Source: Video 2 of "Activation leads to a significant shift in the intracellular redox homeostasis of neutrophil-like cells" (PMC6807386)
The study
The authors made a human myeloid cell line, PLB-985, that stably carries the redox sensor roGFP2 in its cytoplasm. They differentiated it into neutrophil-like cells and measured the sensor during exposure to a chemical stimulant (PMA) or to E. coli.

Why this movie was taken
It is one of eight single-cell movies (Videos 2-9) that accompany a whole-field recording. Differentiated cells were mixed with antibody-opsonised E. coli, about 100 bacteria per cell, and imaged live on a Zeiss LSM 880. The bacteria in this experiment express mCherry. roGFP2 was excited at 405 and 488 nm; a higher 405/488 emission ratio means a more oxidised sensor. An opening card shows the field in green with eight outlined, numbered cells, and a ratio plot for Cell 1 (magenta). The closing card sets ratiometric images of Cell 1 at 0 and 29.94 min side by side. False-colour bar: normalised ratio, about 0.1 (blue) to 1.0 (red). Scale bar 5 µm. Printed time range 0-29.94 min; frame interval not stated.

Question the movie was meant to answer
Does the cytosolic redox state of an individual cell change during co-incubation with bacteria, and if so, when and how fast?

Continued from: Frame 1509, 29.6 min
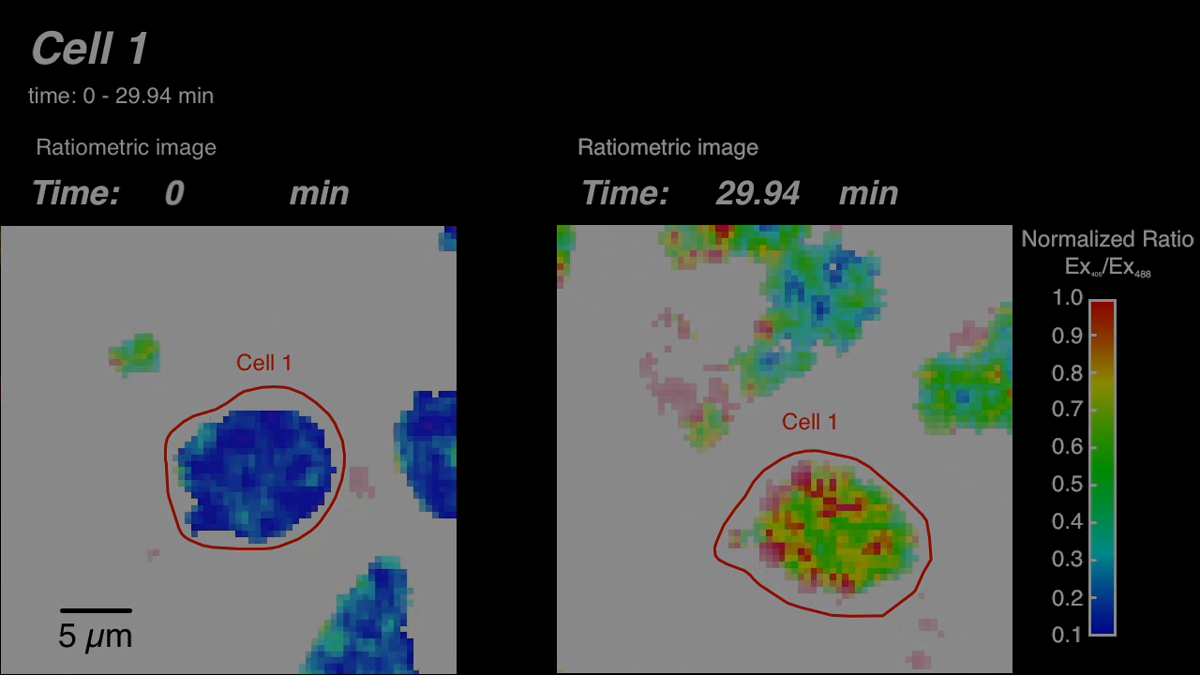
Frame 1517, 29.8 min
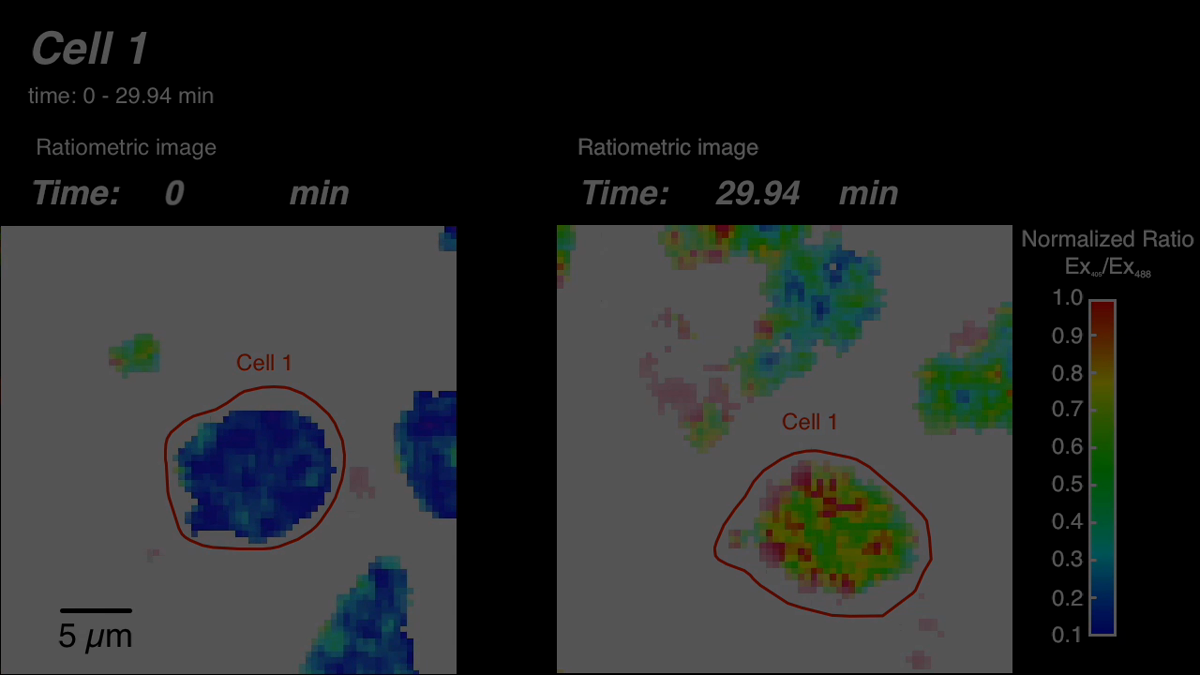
Cell 1 and its neighbours do not change here. The closing card is still fading, and every cell keeps the same pattern of roGFP2 ratios, so no redox event is taking place.

The two fixed time points do add one limit to my emphasis on cell-specific oxidation. At 0 min most of the visible cell area reads about 0.1-0.35, whereas by 29.94 min even the least oxidised neighbour reads about 0.2-0.4 and the others are higher. A smaller shared contribution late in the recording, such as H2O2 released by activated cells or oxidation caused by imaging light, therefore cannot be excluded, although the two views may not contain the same neighbours. It would not readily explain Cell 1's early climb, because close neighbours stayed near 0.1-0.2 while it rose. Cell 1's own oxidant production, probably by NADPH oxidase, remains the likelier main source, but this is untested here.

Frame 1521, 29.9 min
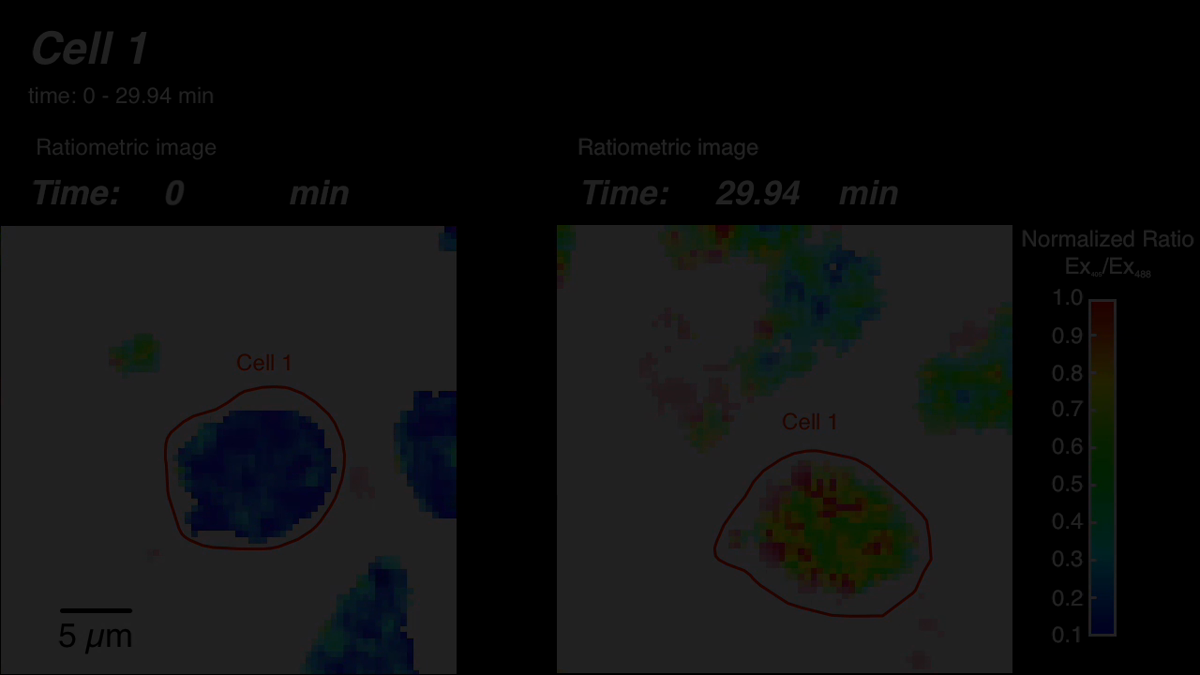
Cell 1 and its neighbours show no redox change here: no biological time passes, and the closing card only fades further. Brightening the dim frame recovers the same ratio pattern in every cell, so roGFP2 has been neither lost nor re-reduced.

The comparison still supports the same answer. Cell 1's cytosol went from mostly reduced, about 0.1-0.2 at 0 min, to strongly oxidised, about 0.6-0.8 with higher patches, by 29.94 min, without evident recovery. Its delayed onset probably reflects the time before oxidant supply, plausibly from NADPH oxidase, outran glutathione- and NADPH-dependent reduction. The movie shows neither that enzyme nor a clear phagosome, so the link to bacterial uptake remains an inference.

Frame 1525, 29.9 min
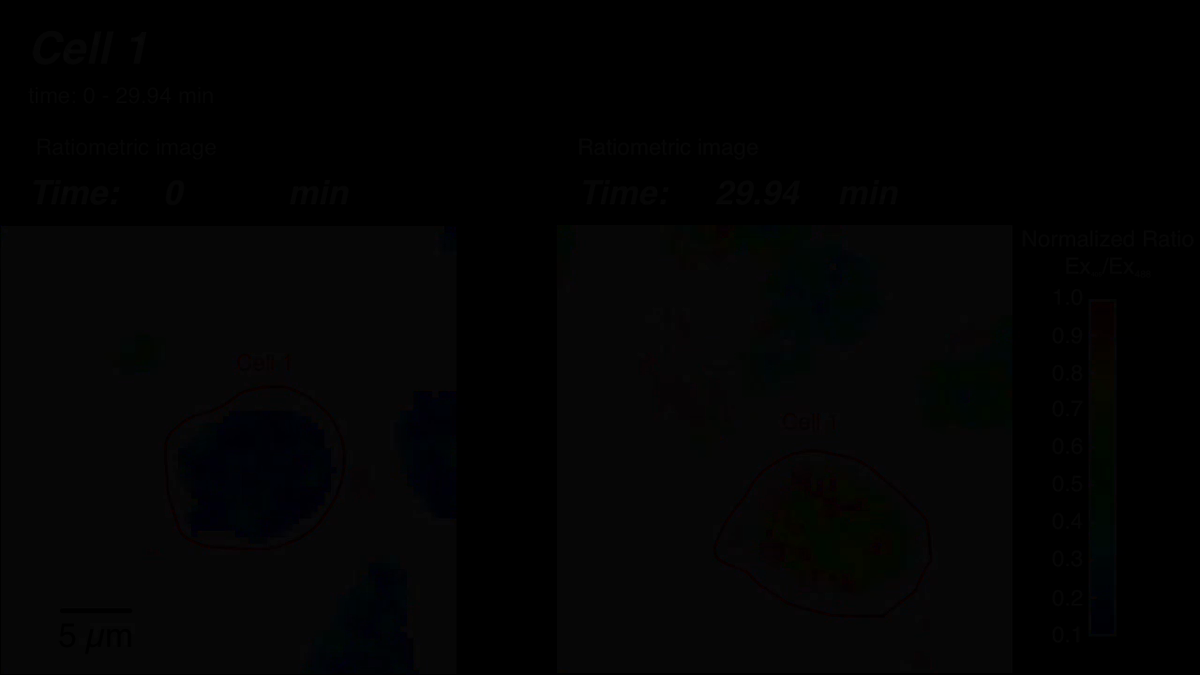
Cell 1 and its neighbours do not change here: no biological time passes, and the closing card has faded almost to black. The specks that now fringe the cells and their outlines come from compression of a nearly black image, so they do not report oxidation at the cell edge. Beneath them, each cell keeps its earlier roGFP2 pattern, with Cell 1 mostly reduced at 0 min and strongly oxidised at 29.94 min.

The answer for Cell 1 therefore stands: after a lag of about 7 min, its cytosol oxidised over minutes and did not recover within the recording. NADPH oxidase output exceeding glutathione- and NADPH-dependent reduction remains the probable explanation, but this movie cannot test it.

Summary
These neutrophil-like cells must keep their cytosol reduced while they attack bacteria. Opsonised E. coli normally engage Fcγ receptors, triggering actin-driven uptake and NADPH oxidase activity. Glutathione- and NADPH-dependent enzymes oppose any oxidant that reaches the cytosol, and roGFP2 reports the balance.

For about 7 min (clock times throughout), Cell 1 stayed mostly reduced, at 0.1-0.3. Its processes met bacteria within the first minute, and one mCherry spot moved with the cell from about 0.9 to 2.5 min. It rounded up by 5.88 min and stayed within a few micrometres of its place. Sustained oxidation began at about 7.3 min, took the median ratio to about 0.37 by 10 min, nearly stalled until 12.5 min, and then reached about 0.60 by 14 min. It held near 0.65 from about 17 min, dipped slightly around 24-25 min, rose again and ended near 0.6-0.8 at 29.94 min, without recovery. Cell 1 regained lobes from about 12 min, so oxidation did not abolish remodelling.

Neighbours differed: one stayed near 0.2 until about 24 min, while another reached about 0.9 by 20.5 min. Oxidant supply, probably from NADPH oxidase, seems to have outrun reduction at a different time in each cell.

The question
Yes, Cell 1's cytosol oxidised. The movie answers clearly whether and when this happened, and how fast. The ratio frames at 5.88 min (still low), 7.3-10 min (first rise), 12.5-14 min (second rise), 17-22 min (plateau) and the closing 0 versus 29.94 min comparison show the course. The first rise ran at about 0.08 per min. The printed slope of 0.03 per min is an average across both rises and the stall. The plotted trace has the same shape, with its onset near 8 min. Sensor emission fell as the ratio first rose while neighbours dimmed little, as oxidation of roGFP2 predicts.

The cause is answered only partly. Close neighbours stayed at 0.1-0.2 during Cell 1's early climb, which argues against a purely bath-wide effect. In the companion whole-field movie most cells oxidise, but one large cell stays near 0.2 for more than 90 min, so imaging light alone is an unlikely cause. No definite phagosome appeared in Cell 1, and this movie has no bacteria-free or inhibitor control.

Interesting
1. Bacterial contact did not predict the timing of oxidation. One neighbour carried mCherry for many minutes while staying near 0.2. Cell 1 met bacteria about 6 min before its cytosol changed, and a second bacterium held to its flank from about 15.1 to 18.9 min without a clear further rise. In other work with this cell line, ingested E. coli were oxidised within seconds of uptake (PMC5839695), so the cytosol may be buffered against early phagosomes. Confidence is moderate, because one focal plane can miss bacteria and cannot prove uptake. Test: z-stacks with an inside/outside bacterial stain, with and without an NADPH oxidase inhibitor.

2. Cell 1 plateaued near 0.65 while the adjacent cell reached about 0.9, with a quarter or more of its area beyond the top of the scale. The sensor therefore probably was not saturated, and supply and reduction may have balanced. Confidence is moderate, because the neighbour's sensor was dim and weak signal also gives off-scale ratios in places without sensor. Test: add H2O2, then DTT, to each cell after the plateau, and inhibit the oxidase during it.

3. Cell 1 oxidised in two steps, and the second followed within about a minute of contact with a more reduced neighbour. That neighbour is unlikely to have been the oxidant source, but it oxidised afterwards. New phagosomes or a failing NADPH supply could also explain the second step. Confidence is good for the steps and low for any role of contact. Test: compare ratio rates before and after contacts in many cells, with catalase in the medium.

